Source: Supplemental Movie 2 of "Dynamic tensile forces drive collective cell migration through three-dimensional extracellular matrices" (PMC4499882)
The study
The authors build small 3D tissues of mouse mammary epithelial cells (the normal line used is EpH4) in moulded cavities inside native type I collagen gel, add HGF to induce collective migration, and use live imaging to study the mechanical interaction between groups of migrating cells ("cohorts") and the surrounding matrix.

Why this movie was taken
It is a high-magnification view of a single cohort from one tissue, with no inhibitor mentioned. Cells express LifeAct-GFP (green, labels F-actin). Red dots are 1 µm fluorescent polystyrene beads embedded in the collagen, used as markers of matrix position; the collagen itself is not visible. Single panel, spinning-disk confocal microscopy. The movie covers 40 h; the methods give one stack every 2 h, starting 24 h after fabrication and HGF addition, but the file has 25 frames, so the exact frame interval is uncertain. No clock is printed. Scale bar 50 µm.

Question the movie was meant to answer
How do the shape and length of the cell group change over time, and do beads in the surrounding matrix move, and if so where, when and in which direction relative to the cells?

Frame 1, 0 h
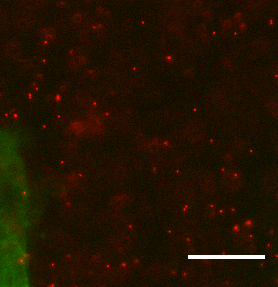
A small mammary epithelial tissue sits in a cavity of native collagen I, and a dim bud may already be leaving its otherwise largely intact edge. EpH4 cells normally stay joined by E-cadherin junctions coupled to cortical actomyosin, and grip collagen through integrins. In other work, HGF acting on the receptor Met promotes protrusion, RhoA-driven actomyosin contractility (PMC4422589) and, in some cells, expression of matrix proteases (PMC2363594), so that groups of cells, often with a leader in front, can invade while staying attached to each other.

LifeAct-GFP shows F-actin as a broad, diffuse band along the tissue border. Partway along it, a faint haze of F-actin tapers into the gel from a broad base and reaches roughly 15-25 µm before fading into background. Its tapered shape suggests an early bud lying mostly out of focus, but one frame cannot settle that, and no sharp leading protrusions are resolved.

The collagen fibres are unseen, but the beads scattered through the gel ahead, a few of them at or overlapping the tissue border, should follow the matrix if they are trapped in its mesh. Beads drawn toward the cells would indicate pulling, beads driven ahead or aside would indicate pushing, and recoil would indicate released tension. These positions are only a starting reference: if filming began about 24 h after HGF was added, the gel may already be strained.

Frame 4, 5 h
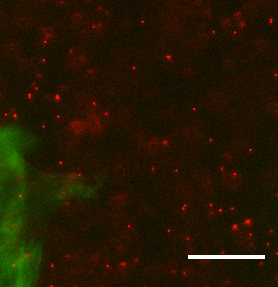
The faint haze noted at 0 h now looks like a real bud: the tissue is sending a cohort into the collagen. A broad F-actin base narrows into an irregular front about 45-50 µm beyond the border, roughly 20-25 µm farther than the initial haze. The front appears early and extends step by step, while F-actin brightens toward it. This fits actin-driven protrusion with the rear still joined to the tissue, though cell boundaries are not resolved and some brightening could come from cells entering focus. Lower along the border, a second, shorter bulge spreads outward.

The matrix ahead shows little net displacement. Most gel beads shift by less than about 1 µm, similar to field-wide drift, with at most a slight bias toward the tissue. The bead beside the cohort stays nearly in place as the front passes it, so the front is not obviously ploughing gel forward. Two beads at the tissue border instead move about 3-5 µm inward, probably dragged by cells or carried on or inside them.

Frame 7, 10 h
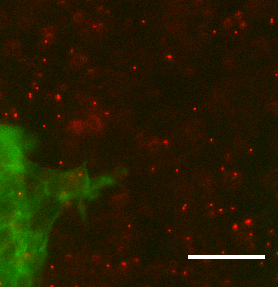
The cohort changes from simple lengthening to gripping the collagen on several sides. Its main front gains about 10-12 µm early in the interval, then nearly stalls, with only a fainter lobe reaching farther by 10 h. Meanwhile a lateral spike appears below the front and lengthens to roughly 10 µm, and a second appears above it by 10 h. These F-actin-rich protrusions probably probe and adhere to fibres through integrins. The cohort's margins bow inward between its base and the spikes, with a thin F-actin line along the lower one, as expected if contractile actomyosin spans anchored points, though myosin is not labelled and sharper focus may contribute. The shorter bulge also spreads a few micrometres.

The gel deforms little, but the nearest bead ahead is already being drawn in. It lies about 15 µm beyond the front at 10 h and has shifted steadily toward the tissue, by about 0.7 µm in this interval, while beads farther ahead shift only about 0.1-0.3 µm, close to measurement error. That bead is also separating from the next one ahead, so the motion is real local strain and not field drift, and it begins before the front arrives. This graded inward movement favours pulling. The bead now overlapping the cohort is not carried forward, again arguing against ploughing.

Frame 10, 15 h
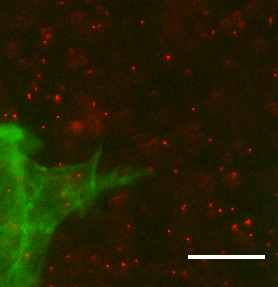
The cohort resumes invasion by sending out a slender leading protrusion while its body thickens behind. The front holds until about 12 h, then its F-actin-rich tip gains roughly 15 µm beyond the earlier faint lobe. The lateral spikes have opposite fates: the lower shrinks to a stub after 12 h, while the upper lengthens to about 15 µm, mostly after 13 h. This suggests probing, with unproductive contacts withdrawn. F-actin sharpens into a continuous arc along the upper margin, supporting a tensile cable between tissue and spike, and the lower notch partly fills, probably with following cells.

The matrix keeps yielding slowly toward the cohort. The bead ahead shifts about another 0.8 µm rearward until the tip meets it at 15 h, bringing its total to about 2 µm, while beads farther ahead move only 0.1-0.3 µm. A bead beside the upper arc moves about 1 µm inward, toward the cohort. Both favour pulling over pushing, and the gradient with distance places the source of tension at the cohort. Beads overlapping the cohort stay put, whereas one within the tissue border travels about 8 µm inward by 13 h, then slightly back, so it probably rides with cells and does not report gel strain.

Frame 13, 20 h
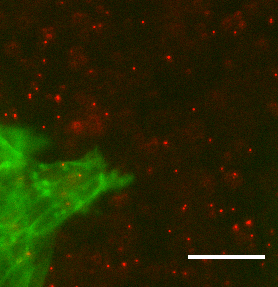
The cohort gives up its slender leading protrusion but keeps the ground gained by its body. The tip creeps about 4 µm farther by 17 h, then withdraws roughly 14 µm by 18 h and ends as a short, stubby front; movement out of the plane could contribute. The upper lateral spike broadens into a webbed lobe, and a brighter F-actin cable runs from the front along the lower margin. Actin has probably been reorganised from a thin probe into a wider, contractile front.

The bead the tip had reached is dragged about 1 µm farther rearward, nearly all by 18 h, and does not recoil after the tip has gone. The next bead ahead barely moves, so this is local strain. Withdrawal was therefore probably a contractile pull on the gel, or at least did not release the tension already stored there. A pulling retraction of this kind has been seen in endothelial sprouts, where beads moved toward a protrusion as it shortened (PMC6946139). Beside the upper arc, the margin spreads over a bead that moves about 1.5 µm along it toward the front, through local traction or cell carriage. The upper arc's link to the tissue dims, perhaps from remodelling or focus.

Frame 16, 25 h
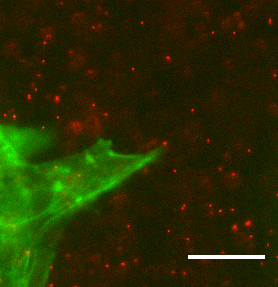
The cohort resumes invasion, now with its whole front drawn into a tapered leading protrusion. From 20 to 22 h the stubby front mainly turns; by 23 h it has gained about 14 µm, and by 25 h another 10 µm or so. F-actin condenses into a long cable along the lower margin from tip toward base, and a thin concave arc joins the tip to the still-extending upper lobe, as expected for contractile bundles spanning adhesions. The blunt front at 20 h was therefore a pause. An internal F-actin band, possibly a cell-cell junction, is prominent by 23 h, then gives way to a compact focus.

The matrix now gives stronger evidence of pulling. After drift correction, a bead beside the advancing lower flank lies about 2-2.5 µm rearward, though its changing focus limits precision, and several beads ahead shift 0.3-0.7 µm toward the cohort. The bead reached by the tip is not pushed ahead. Another at the upper margin moves about 4 µm rearward while a nearby one inside the outline stays put, suggesting local traction or cell carriage.

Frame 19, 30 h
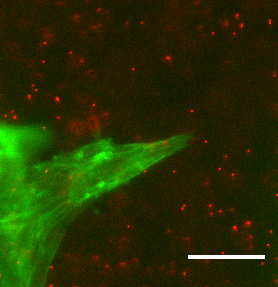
The cohort makes its longest reach so far while strengthening the protrusion behind it. The tip gains only about 8 µm by 28 h, forking at 27 h; the lower prong is a small side spike at 28 h and is gone by 30 h, while the upper branch advances another 12-13 µm. The concave margin behind the upper lobe fills to nearly straight, and the dominant lower cable gives way to several lengthwise F-actin bundles. Load is probably now shared along a broader leading protrusion. The upper connection to the tissue dims, through thinning or focus, while F-actin strands still fan from the lower base into it.

The matrix supports pulling more clearly. The bead just ahead moves about 1.5 µm toward the approaching tip, mostly after 27 h, while others nearby shift roughly 0.4-0.7 µm and distant beads hardly move. The bead overrun by the tip stays put, so the front still does not plough gel forward. Near the base, a bead within the outline moves about 6 µm rearward, mostly by 28 h, through local traction or cell carriage.

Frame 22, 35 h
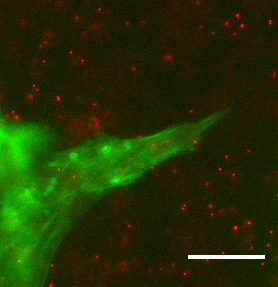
The cohort now pulls the matrix strongly as it extends. It advances only about 3 µm by 32 h while a second prong forms on its upper edge; by 33 h the front is clearly forked and its upper prong reaches about 14 µm farther, then another 10 µm. The lower prong meanwhile retracts to a stub by 35 h, again suggesting competition between protrusions.

The bead just ahead at 30 h moves about 9 µm, mainly rearward, with over 7 µm of that between 32 and 33 h as the lower prong passes it, then returns about 3 µm as that prong shortens, as expected for integrin-transmitted traction and partial release. Distant beads barely move, so the strain is local. The lower-flank bead, which had been drawn about 5 µm rearward, now moves about 5 µm forward, mostly after 33 h, and ends within about 1.5 µm of its 0 h position; this looks like elastic recoil as the cohort's grip moves on. A base bead moves about 8 µm forward by 33 h, also reversing its earlier rearward shift, through release, contraction along the cohort or cell carriage. An F-actin arc marks the front group's rear at 33 h, probably a cell boundary; the dimmer neck behind it still holds F-actin strands, so detachment is not shown.

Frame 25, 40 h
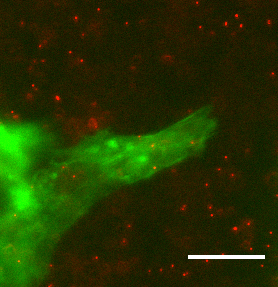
The cohort makes another fast reach, then gives it up while its body keeps moving forward. Its tip gains about 14 µm by 38 h as two fine, nearly parallel spikes, then withdraws more than 20 µm by 40 h to a blunt front about 7-9 µm behind its 35 h position; leaving the focal plane could contribute. Most F-actin foci in the body, possibly junctions, continue forward by roughly 6-20 µm, so following cells are probably advancing. The lower neck also fills and widens, making detachment less likely.

Local matrix loading is cyclic. The bead at the front's lower edge moves about 5 µm rearward by 37 h, springs back by 38 h, then shifts about 2 µm rearward as the spikes retract. This fits repeated integrin grip, pull and release, though its changing focus limits precision. The lower-flank bead moves about 2 µm farther forward and stays within about 1.5 µm of its 0 h position, as if the gel there has relaxed after the front passed. A base bead moves about 3.5-4 µm forward, through the same release, contraction or cell carriage. Beads farther ahead barely move, so neither the reach nor its withdrawal pushes the gel forward.

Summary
The cohort advances by extending F-actin-rich protrusions, gripping collagen and bringing joined cells forward behind them. HGF normally promotes this through Met, integrin adhesion and actomyosin, none of which is labelled here. A faint tapered haze at the border (0 h) became a clear bud by 5 h. By 10 h lateral spikes flanked the front, which reached about 55-65 µm beyond the original border. A slender leading protrusion extended by 17 h and withdrew by 18 h, while the body widened. From 20 to 30 h the front tapered and reached about 110 µm, with F-actin cables running lengthwise along it. It forked by 33 h, shot out fine spikes by 38 h (roughly 145 µm), then withdrew to a blunt front near 125 µm at 40 h. The base stayed visibly linked to the tissue. Invasion was thus a ratchet: leading protrusions came and went, but most ground gained by the body was kept. Displacements of nearby beads, mainly toward the tissue, indicate that the cohort pulls on collagen, both before its front arrives and while protrusions withdraw. In the companion movie of another tissue, beads around the emerging cohorts also move toward the tissue, by about 2-6 µm.

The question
Partly to clearly answered. The cohort grows from a faint 15-25 µm haze to over 120 µm, changing from bud to tapered, forked, then blunt (0, 10, 20, 30, 40 h). Beads do move, most strongly near the front and flanks. One bead first ahead of the tip, later at the lower flank, is drawn steadily toward the tissue: about 0.5 µm by 5 h, 1 µm by 10 h, 2 µm by 15 h, 3 µm by 20 h and 5 µm by 25-30 h. It returns to within about 1.5 µm of its start by 35 h, after the front has passed. A second bead, ahead of the later tip, shifts about 3 µm toward the cohort by 30 h and about 11-12 µm by 40 h after drift correction, with partial recoils. Beads tens of micrometres ahead drift toward the cohort by only about 1-2 µm over the whole movie. None is clearly pushed forward by the tip, so pulling dominates. Unseen fibres, focus changes, possible cell carriage and the uncertain frame interval limit measurements of strain and speed.

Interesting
1. The flank bead moved rearward by about 5 µm by 30 h, then returned close to its start. A base bead moved rearward by about 10 µm and returned along the cohort, but stayed roughly 3 µm displaced sideways. This suggests mainly elastic recoil as traction moves on, perhaps with some lasting rearrangement or cell carriage at the base. In human mammary organoids, back-and-forth cell motion in branches can plastically reorganise collagen (PMC8115695). Moderate confidence. Test: image fibres by reflectance, then relax cells with blebbistatin or lyse them and measure residual strain.

2. Spikes and prongs competed, one usually extending as another shrank. Adhesion strength or local fibre stiffness may choose the winner. Moderate confidence in the pattern, low in the cause. Test: label paxillin with fibres, or laser-cut one prong and watch the other.

3. Compact F-actin foci inside the body mostly moved forward even as the tip withdrew (35-40 h). They may be multicellular junctions, or small apical lumens retained during invasion. Low confidence. Test: E-cadherin, ZO-1 and podocalyxin staining, with nuclear tracking to check whether following cells advance.

